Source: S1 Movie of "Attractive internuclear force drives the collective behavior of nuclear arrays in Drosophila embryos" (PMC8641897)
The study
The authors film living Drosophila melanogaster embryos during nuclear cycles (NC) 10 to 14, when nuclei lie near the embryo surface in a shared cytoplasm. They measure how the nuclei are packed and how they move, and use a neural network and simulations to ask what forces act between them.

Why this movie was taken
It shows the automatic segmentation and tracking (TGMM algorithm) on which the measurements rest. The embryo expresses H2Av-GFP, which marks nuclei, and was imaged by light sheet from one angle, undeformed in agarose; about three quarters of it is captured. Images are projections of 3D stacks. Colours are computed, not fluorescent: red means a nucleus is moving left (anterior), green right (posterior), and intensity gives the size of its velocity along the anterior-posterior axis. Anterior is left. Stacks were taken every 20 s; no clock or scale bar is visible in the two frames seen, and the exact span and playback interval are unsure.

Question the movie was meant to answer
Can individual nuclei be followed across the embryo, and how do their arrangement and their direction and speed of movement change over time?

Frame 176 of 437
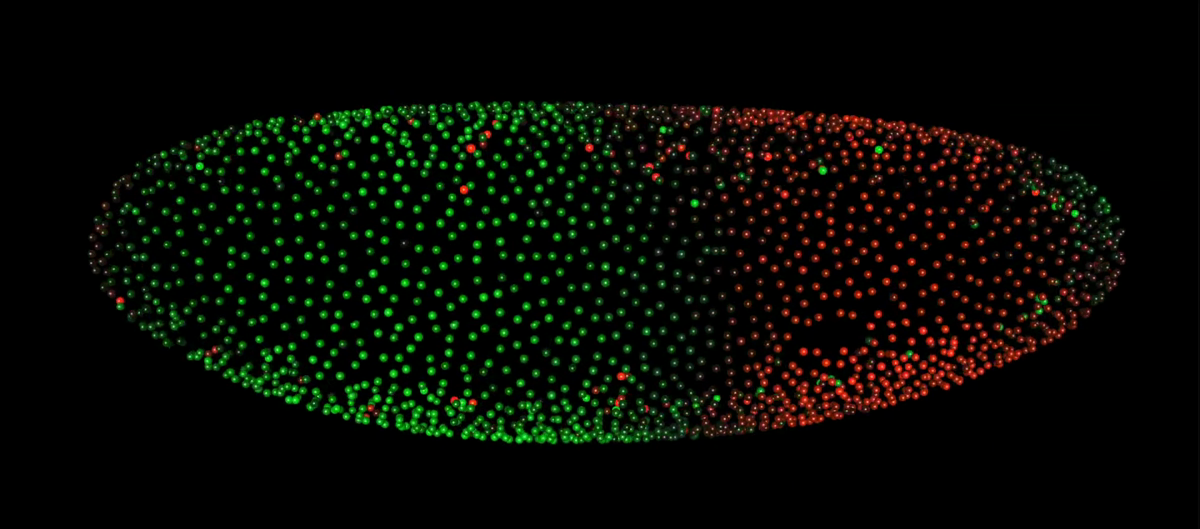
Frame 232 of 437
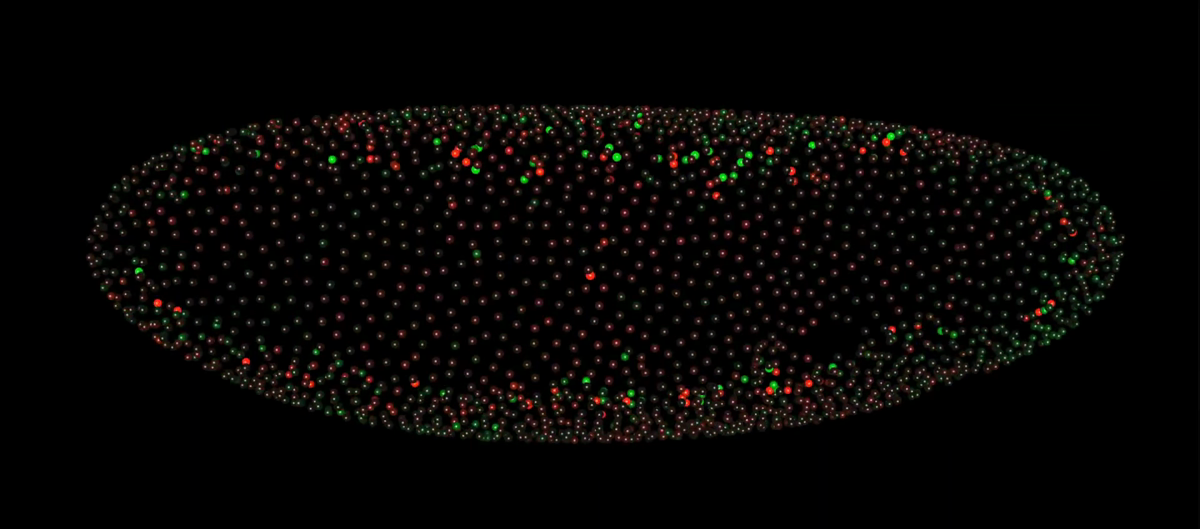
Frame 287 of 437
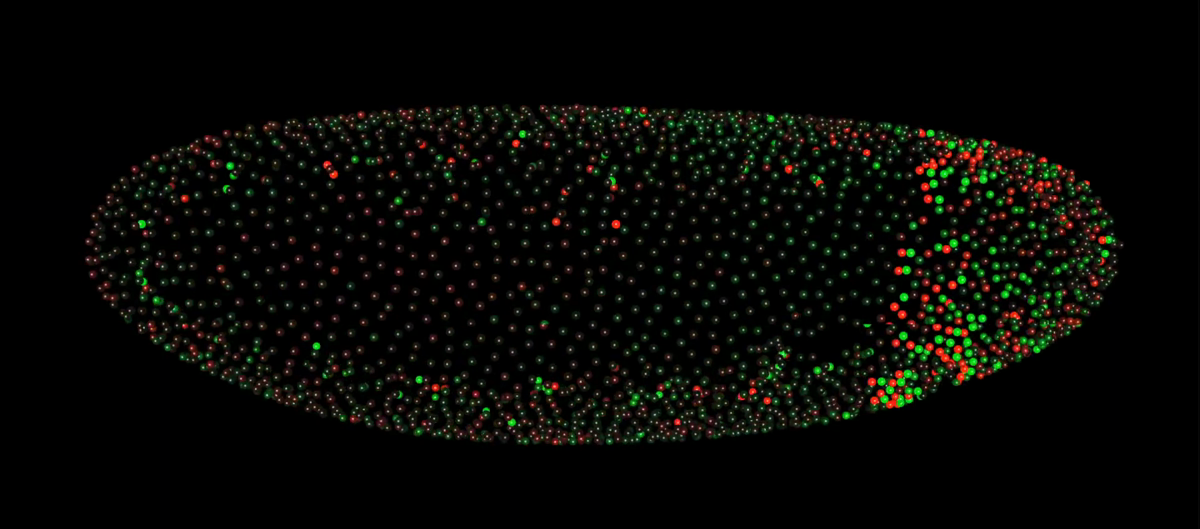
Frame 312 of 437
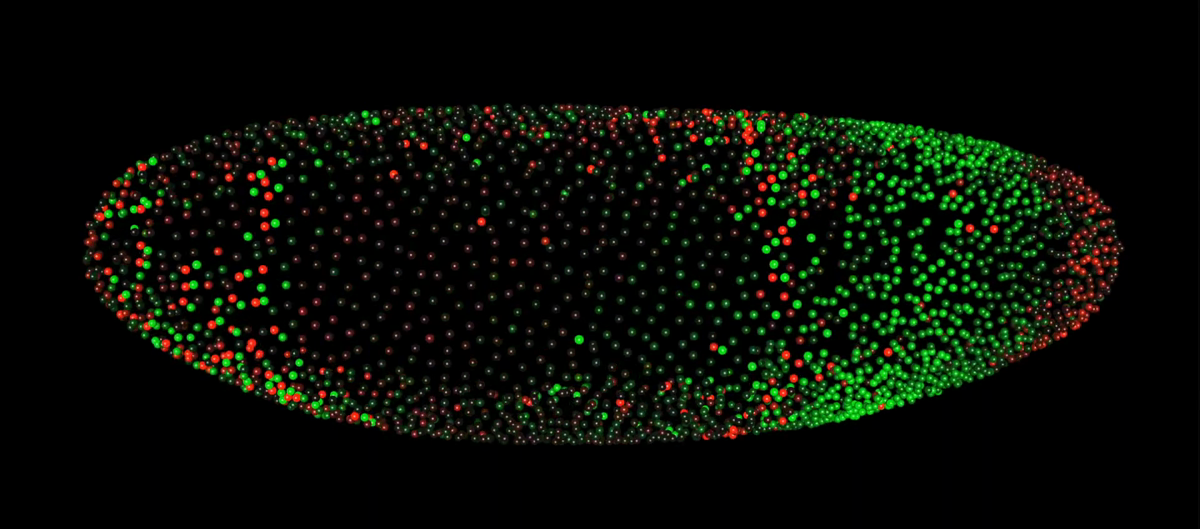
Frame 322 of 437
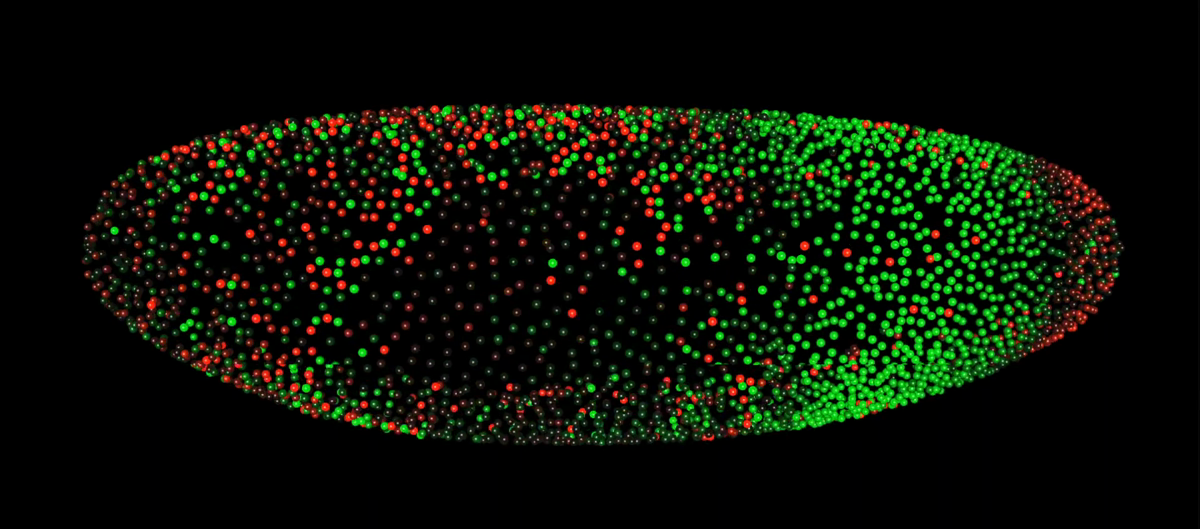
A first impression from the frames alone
A travelling out-and-back pulse crosses the resting array before mitosis. Seen: nuclei at rest at frame 237 move together posteriorly over about 0.5-0.85 of embryo length at frame 250, with no separating sisters, while the tip and the anterior half do not join. By frame 262 weak posteriorward motion lies further forward, and part of the region behind it, clearest along one margin, drifts anteriorly. That looks like a short forward-travelling pulse with a return stroke. Spindle elongation cannot drive it because anaphase pairs first appear at the posterior end around frame 275. Inference: it may be a mechanical sign of mitotic entry, such as a Cdk1-linked change in cortical tension, loss of cytoskeletal anchoring that releases stored strain, or yolk movement. The region it occupies resembles the later posterior sheet, so it may reveal a region that is already softer or less anchored.

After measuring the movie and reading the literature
Nuclei shift in a small wave before dividing
Several minutes before the last synchronous division of a fly embryo, posterior nuclei make a small travelling shift towards the posterior pole and partly back; a similar step is visible by eye in 3 of 4 embryos in the authors' own plots, though the text passages read do not describe it.

The cause of this movement cannot be tested here: the movies show only computed nuclear positions, with no Cdk1, myosin, actin-cap, yolk or chromatin signal, and the speeds can be measured in one embryo only.

What is seen is clear. Before the thirteenth division the nuclei lie almost still. Then, with no sister chromosomes separating, posterior nuclei slide together towards the posterior pole. The movement passes forward to mid-embryo and is followed by a weaker slide back. S2 Movie, which appears to show the same embryo, gives a peak of 2.06 µm/min against a resting scatter of 0.1 or less, and a return of about 0.5 µm/min, so recovery is partial. Anaphase scatter, plain in the same data for three divisions, is absent until about 127.3 min. The lead is 3.6-4.2 min at the better-defined positions, but 2.3 to 5.9 over all. Spindle elongation cannot be the cause.

The anterior is not idle. It drifts weakly towards its own pole, and a reversal then runs inward from the anterior end, which divides later. The drift itself does not run inward, so it may only be counter-motion. Before the twelfth division there is a weaker version: out and back in the posterior, but mainly inward in the anterior. Opposite motion in the two halves and little DV motion argue against drift.

In the authors' trajectories of four embryos I see, by eye, a step before the thirteenth division in three, including an anterior one in embryo D. Embryo B shows none clearly. The likeliest reading, about 65%, is a mechanical response tied to mitotic entry. That the posterior is softer is not supported. A yolk or egg contraction independent of the cell cycle remains possible.

The authors plotted it but did not describe it in the passages read: an unmarked streak in Fig 2D and unnumbered peaks in Fig 2E and S6 Fig. They reject a repulsive model partly for an extra early motion. That motion points inwards and hugs the division front, so the real pulse does not rescue it.

The kind of event is known. Idema and colleagues reported displacement waves following metaphase onset. What is left as new is a short cycle-13 pulse with recoil and an apparent speed of 0.29 against 0.18 egg lengths per minute for anaphase, in one embryo; a speed peak need not mark the trigger. The 'yo-yo' paper could not be opened and may already show it. Several supplementary figures, including S7 Fig, were not opened.

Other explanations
1. Same event as the displacement after metaphase onset of Idema et al. (a version of the best explanation, about 45%). For: travelling AP displacement before anaphase. Against: theirs is shown for cycle 11 as a slow shift to a new equilibrium, with metaphase and anaphase fronts of equal speed; here a short pulse with partial return. Cannot be decided without chromatin stage.

2. Spindle elongation/anaphase. Excluded in this embryo: no scatter until about 127.3 min. About 1%.

3. Drift, rotation or registration jump. Against: opposite signs in the two halves, front moving over many stacks, little DV motion, similar steps in C and D. About 4%.

4. TGMM or display artefact. Against: ordered motion of hundreds of nuclei, present in the authors' speed and trajectory plots. For: all of these come from one tracking pipeline. About 3%.

5. Yolk or whole-egg contraction not linked to the cell cycle. For: yolk not imaged, embryo B unclear, lag not constant. Against: the end that leads is the end that divides first in the movie embryo, and it precedes division in 3 of 4. About 25%.

6. Extra early motion of the repulsive-force model. Against: in S20C and S6 it hugs the division front and points to mid-embryo; the real NC13 pulse points to the pole minutes earlier. About 2%.

7. A softer posterior region as the reason for its site. Not supported: embryo D shows the step anteriorly, and the leading pole is a simpler reason.

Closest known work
Nearest opened: PMC3813724 (Idema 2013): displacements along the long axis follow both metaphase onset and anaphase onset, each with the mitotic wavefront pattern. Same: a collective AP displacement wave before anaphase. Left as new: a brief NC13 pulse with partial return, and an apparent speed different from the anaphase front (one embryo).

PMC8641897 (source, opened): plots it, not described in the passages read.

PMC5636809 (starfish surface contraction waves guided by Cdk1; search abstract only, not opened): analogous mechanism in another organism. PMC3069073 (actomyosin in prophase force balance, fly embryo; abstract only, not opened): cortex at single-nucleus scale.

Not opened, leads only: Lv et al. 2020 'yo-yo' movement (ref 3 of the source) and Deneke et al. 2016 Cdk1 waves. Not found in the open searches; either could already contain the pulse.

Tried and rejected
S1 frame count as a clock (near-duplicate frames). Automatic axis finding in S2 failed; axes calibrated from tick labels. Automatic anaphase time at x=0.59-0.77 fell on a later scatter band. 'Anterior does not join': it moves weakly the other way. 'Full return': only partial. 'A pulse starts at each pole': narrowed, since only the anterior reversal runs inward. 'Polewards in every cycle': rejected, NC12 anterior is mainly inward. Softer posterior: not supported. Embryo B: no clear step. NC11: hidden by the preceding motion.

